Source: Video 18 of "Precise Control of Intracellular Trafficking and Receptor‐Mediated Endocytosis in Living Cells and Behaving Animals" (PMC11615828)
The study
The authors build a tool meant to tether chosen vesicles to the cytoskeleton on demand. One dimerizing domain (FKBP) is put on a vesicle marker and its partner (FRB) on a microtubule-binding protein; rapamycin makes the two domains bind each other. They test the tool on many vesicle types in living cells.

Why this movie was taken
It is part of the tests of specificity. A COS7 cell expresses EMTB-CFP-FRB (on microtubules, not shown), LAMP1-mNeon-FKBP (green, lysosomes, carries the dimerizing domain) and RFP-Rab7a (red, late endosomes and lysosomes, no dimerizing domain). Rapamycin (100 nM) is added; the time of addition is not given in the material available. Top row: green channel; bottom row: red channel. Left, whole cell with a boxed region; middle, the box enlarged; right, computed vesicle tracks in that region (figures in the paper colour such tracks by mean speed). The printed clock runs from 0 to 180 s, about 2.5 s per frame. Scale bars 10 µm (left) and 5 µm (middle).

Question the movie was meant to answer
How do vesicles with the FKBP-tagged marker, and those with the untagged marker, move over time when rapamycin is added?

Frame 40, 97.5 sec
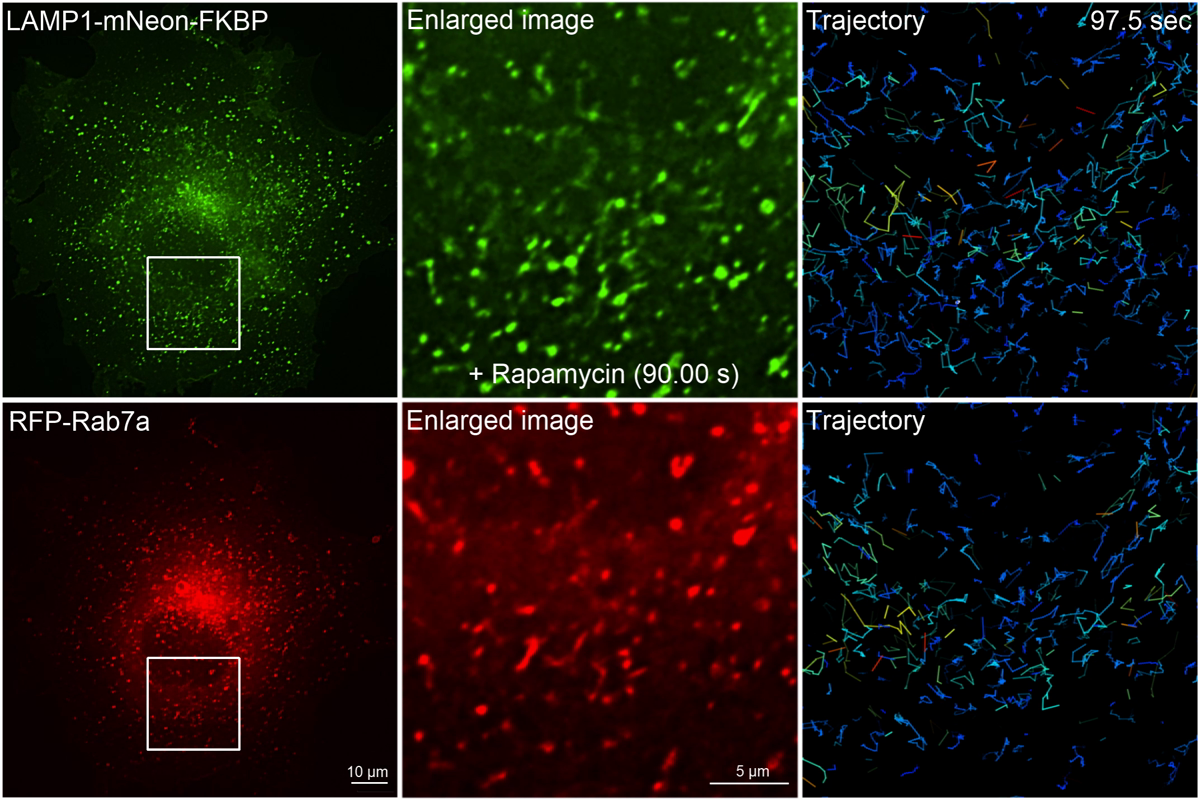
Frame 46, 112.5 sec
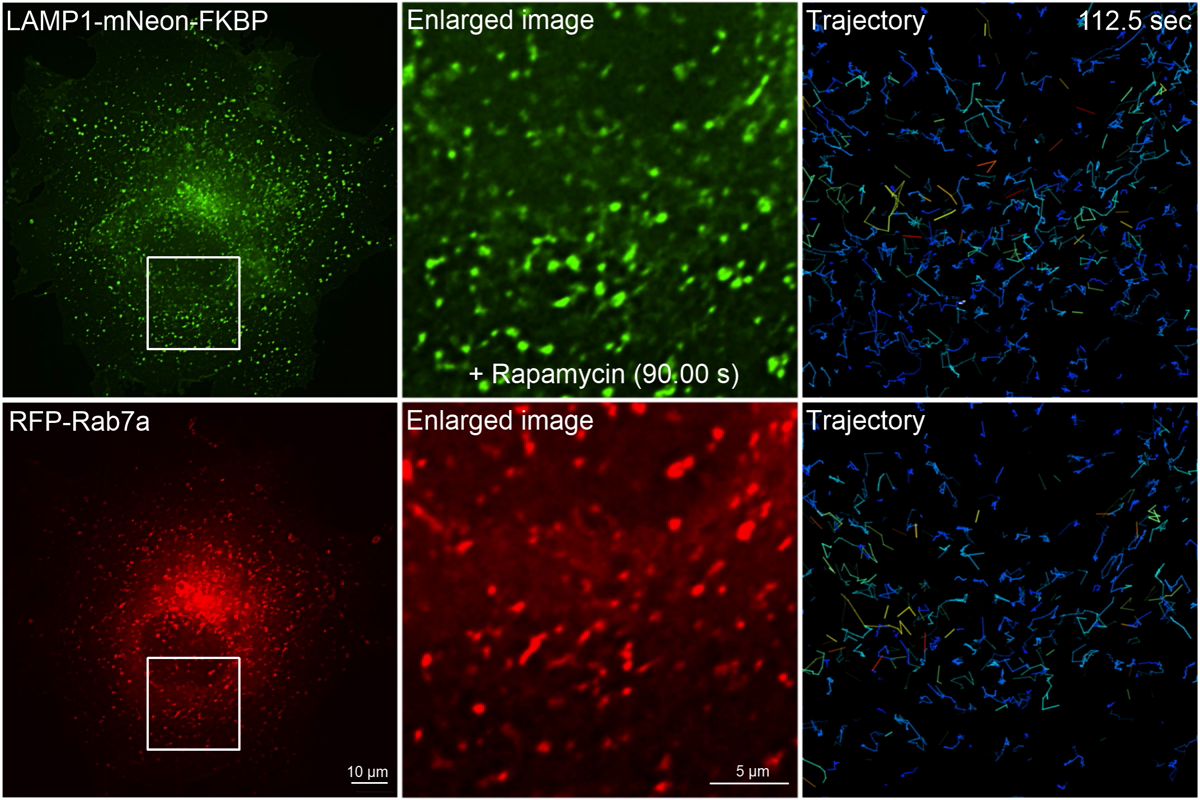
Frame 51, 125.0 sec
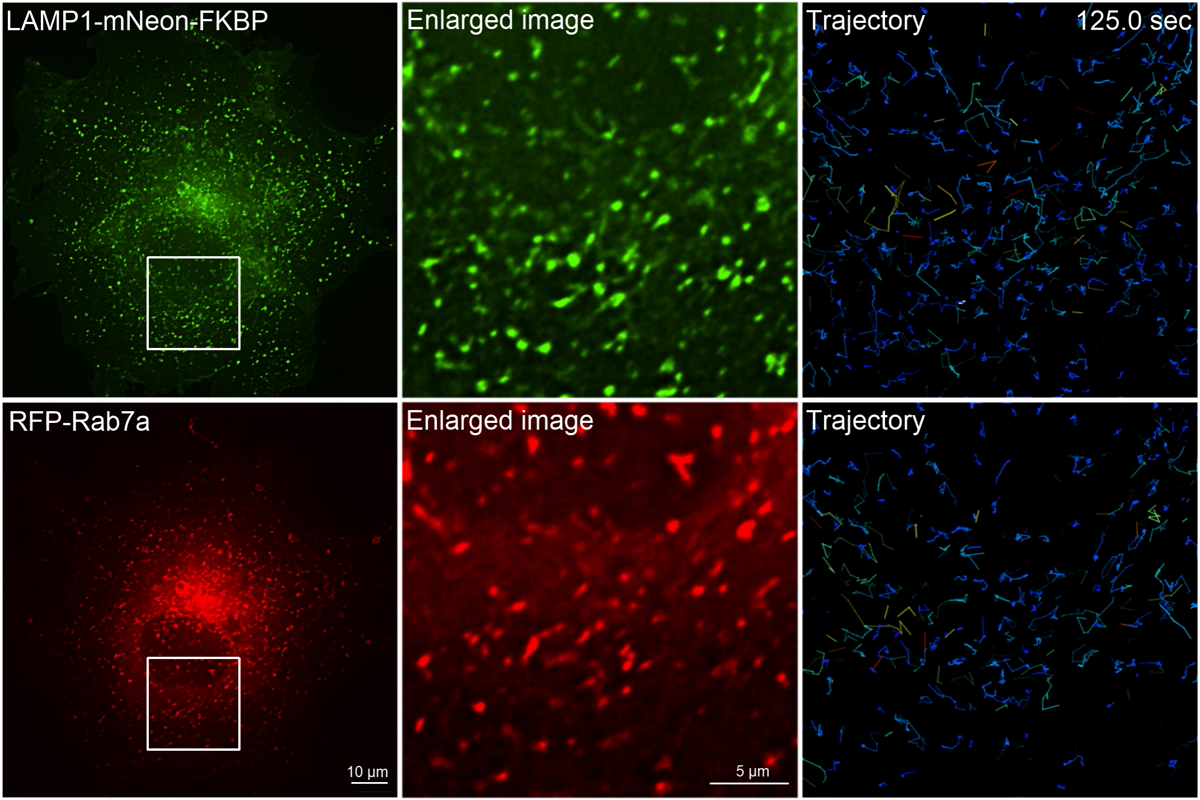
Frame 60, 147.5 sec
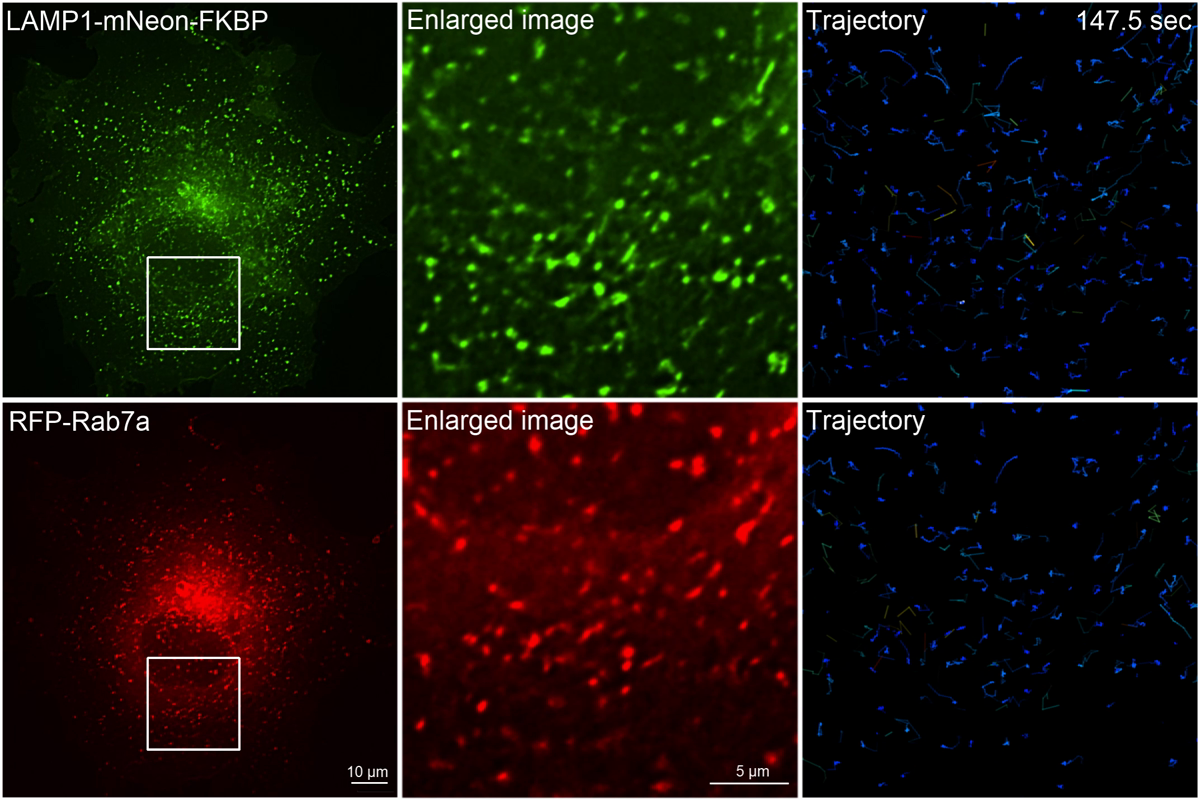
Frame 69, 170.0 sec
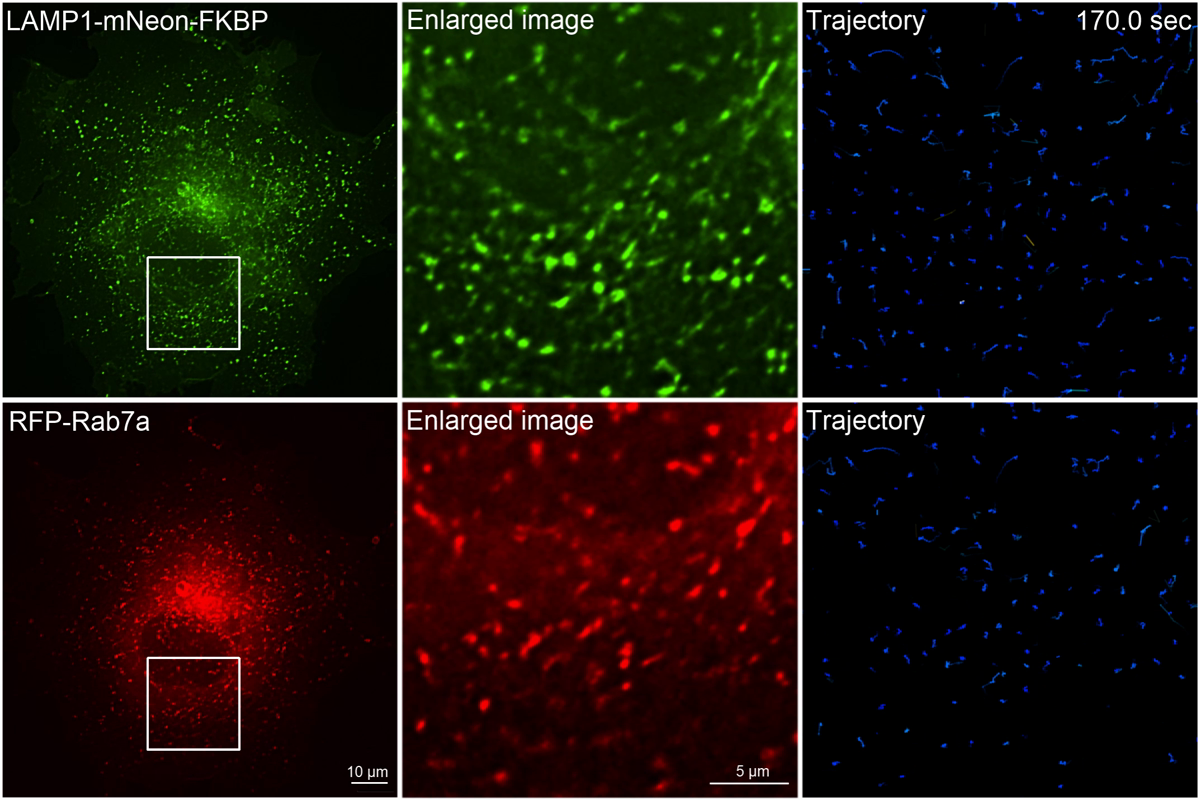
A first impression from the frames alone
Untagged Rab7a membranes stop with the same time course as the FKBP-tagged lysosomes, with no visible mobile Rab7a remainder. Frames: both populations move alike until about 95 s, slow together from 95-97.5 s and are almost static by 170-180 s. About three quarters of bright Rab7a puncta coincided with LAMP1 before the drug, so shared LAMP1-FKBP membrane explains most of the arrest. Established: late endosomes and lysosomes form a continuum and often carry both proteins. Inference: if the remaining Rab7a puncta truly lacked LAMP1-FKBP, a subset should have kept moving, and no clear fast subset remains. They may carry LAMP1 below detection, in which case few copies are enough to hold an organelle. They may also be held by contact with tethered neighbours or by fewer usable tracks. The movie thus bounds the tool: it acts on any organelle carrying some tagged protein, not on one marker's vesicles.

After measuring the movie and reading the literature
Untagged Rab7 organelles stop with the tagged lysosomes
In one cell, when lysosomes carrying a drug-activated anchor are tied to microtubules, organelles bearing the untagged marker Rab7 stop at the same time (fast tracks fall from 143 of 244 to 4 of 131), most likely because most of them also carry the tagged lysosomal protein.

Late endosomes and lysosomes exchange membrane constantly, so a tether on LAMP1 should also hold most Rab7a organelles. The first reader saw that, and asked why no Rab7a vesicles escaped. Three tests that would settle the cause are missing: LAMP1 without FKBP, a third cargo in the same cell, and many LAMP1-poor vesicles followed across the drug.

The observation holds in this one cell. Rapamycin is captioned at 90 s. Speeds in both channels begin to fall about 7 s later, without a lag we can resolve. LAMP1 falls to 0.22 and Rab7a to 0.28 of the starting speed, and fast Rab7a tracks drop from 143 of 244 to 4 of 131. Signal and sharpness are steady. Peroxisomes in two sister movies keep 93-98% of their speed, so the drug alone is not enough.

The channels are displaced by about 0.3 µm. After correction 86-92% of Rab7a puncta have LAMP1 signal, but 44-45% would by chance, leaving about 75-85%. The first reader's three quarters was fair. Stricter criteria give 37-65%. Counts in a related monkey kidney line imply about 85%. Shared membrane is the likely main cause.

What of the rest? LAMP1-poor tracks slowed from 0.142 to 0.042 µm/s, in proportion to LAMP1-rich ones, with 0 of 11 still fast; a second cut left 1 of 10 fast, and LAMP1-poor tracks slightly faster. Most are different vesicles before and after, and only 3 span the drug. In the two Rab5b movies tag-poor vesicles kept moving, so the sorting can detect a mobile remainder, and the claim does not extend beyond this cell. Trace tag, held neighbours and chance selection all remain open; some poor objects show faint green.

The paper already reports and plots the joint arrest (Fig. 2e,f). Fig. S16 says FKBP-negative Rab7a vesicles are unaffected, the opposite of the reader's inference, using hand-defined classes and 60 tracks. The paper's panels fit loosely: 32% overlap (Fig. 2d) and unaffected tag-negative vesicles predict 0.75-0.82, against 0.60 plotted (read by eye). Under-counted overlap would narrow the gap; strict overlap here rises from 6-23% to 37-61% on registration, but the authors' images were not tested.

Moving a whole membrane by tagging one component is also known from TPD54 rerouting. The finding is real but ordinary. What remains is a caution: specificity depends on which membranes carry any tag, and overlap counts need registered channels and a chance control.

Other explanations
For the bulk arrest: (a) drug addition or rapamycin slowing all traffic, ~4%. Against: peroxisomes at 0.93-0.98 under the same protocol; but no untethered endosomal control in this cell. (b) Holding of tag-free organelles by tethered neighbours or a crowded microtubule as the main cause, ~4%. Against: peroxisomes not held, though they are not endosomal; Fig. S16. (c) Focus, bleaching or bleed-through, ~2%. Against: steady contrast, intensity and red counts; red and green brightness correlate only weakly (0.17).
For the LAMP1-poor minority only: trace tag ~50%; class mixing, chance selection or small numbers ~35% (poor tracks 13 of 244 before and 11 of 131 after; motion between channel exposures can hide a tag before the drug); holding by neighbours ~15%.

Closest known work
PMC11615828 (source, opened): same cell and same co-arrest; claims FKBP-negative vesicles are spared. PMC3200357 (opened) is the nearest other paper: most endo-lysosomal vesicles carry both Rab7 and LAMP1 (70% in BS-C-1, 91% in HeLa) and all 50 tracked Rab7 vesicles began in a double-positive one; no tethering. PMC7039206 (opened): rerouting FKBP-TPD54 with rapamycin carries untagged cargo, SNAREs and 16 of 43 Rabs along; same principle, different vesicle and anchor, Rab7a negative. PMC3485558 (opening seen in search only): a related trapping tool. What is left as new is only the sorting of this one cell by LAMP1 level, 11-13 LAMP1-poor tracks per period, and the arithmetic mismatch between Fig. 2d, 2f and S16.

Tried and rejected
Residual from the temporal median as a mover count: late residuals stayed at 55 per frame in red (about 99 before) and 81 in green (134-144 before). That goes against near-complete arrest if taken at face value; I set it aside because small shape, position and intensity changes also leave residuals, but did not prove this. Spanning LAMP1-poor tracks: 3 only. Late dim LAMP1-poor links are faster than LAMP1-rich ones (0.048 against 0.030 µm/s), and for bright puncta the gap shrinks (0.029 against 0.026), so localisation noise is likely. Caption frames 37-49 alter unmasked green statistics, so captions were masked. S20 green used a low threshold, so its absolute speed is unreliable. Searches for other trapping tools gave no closer case.

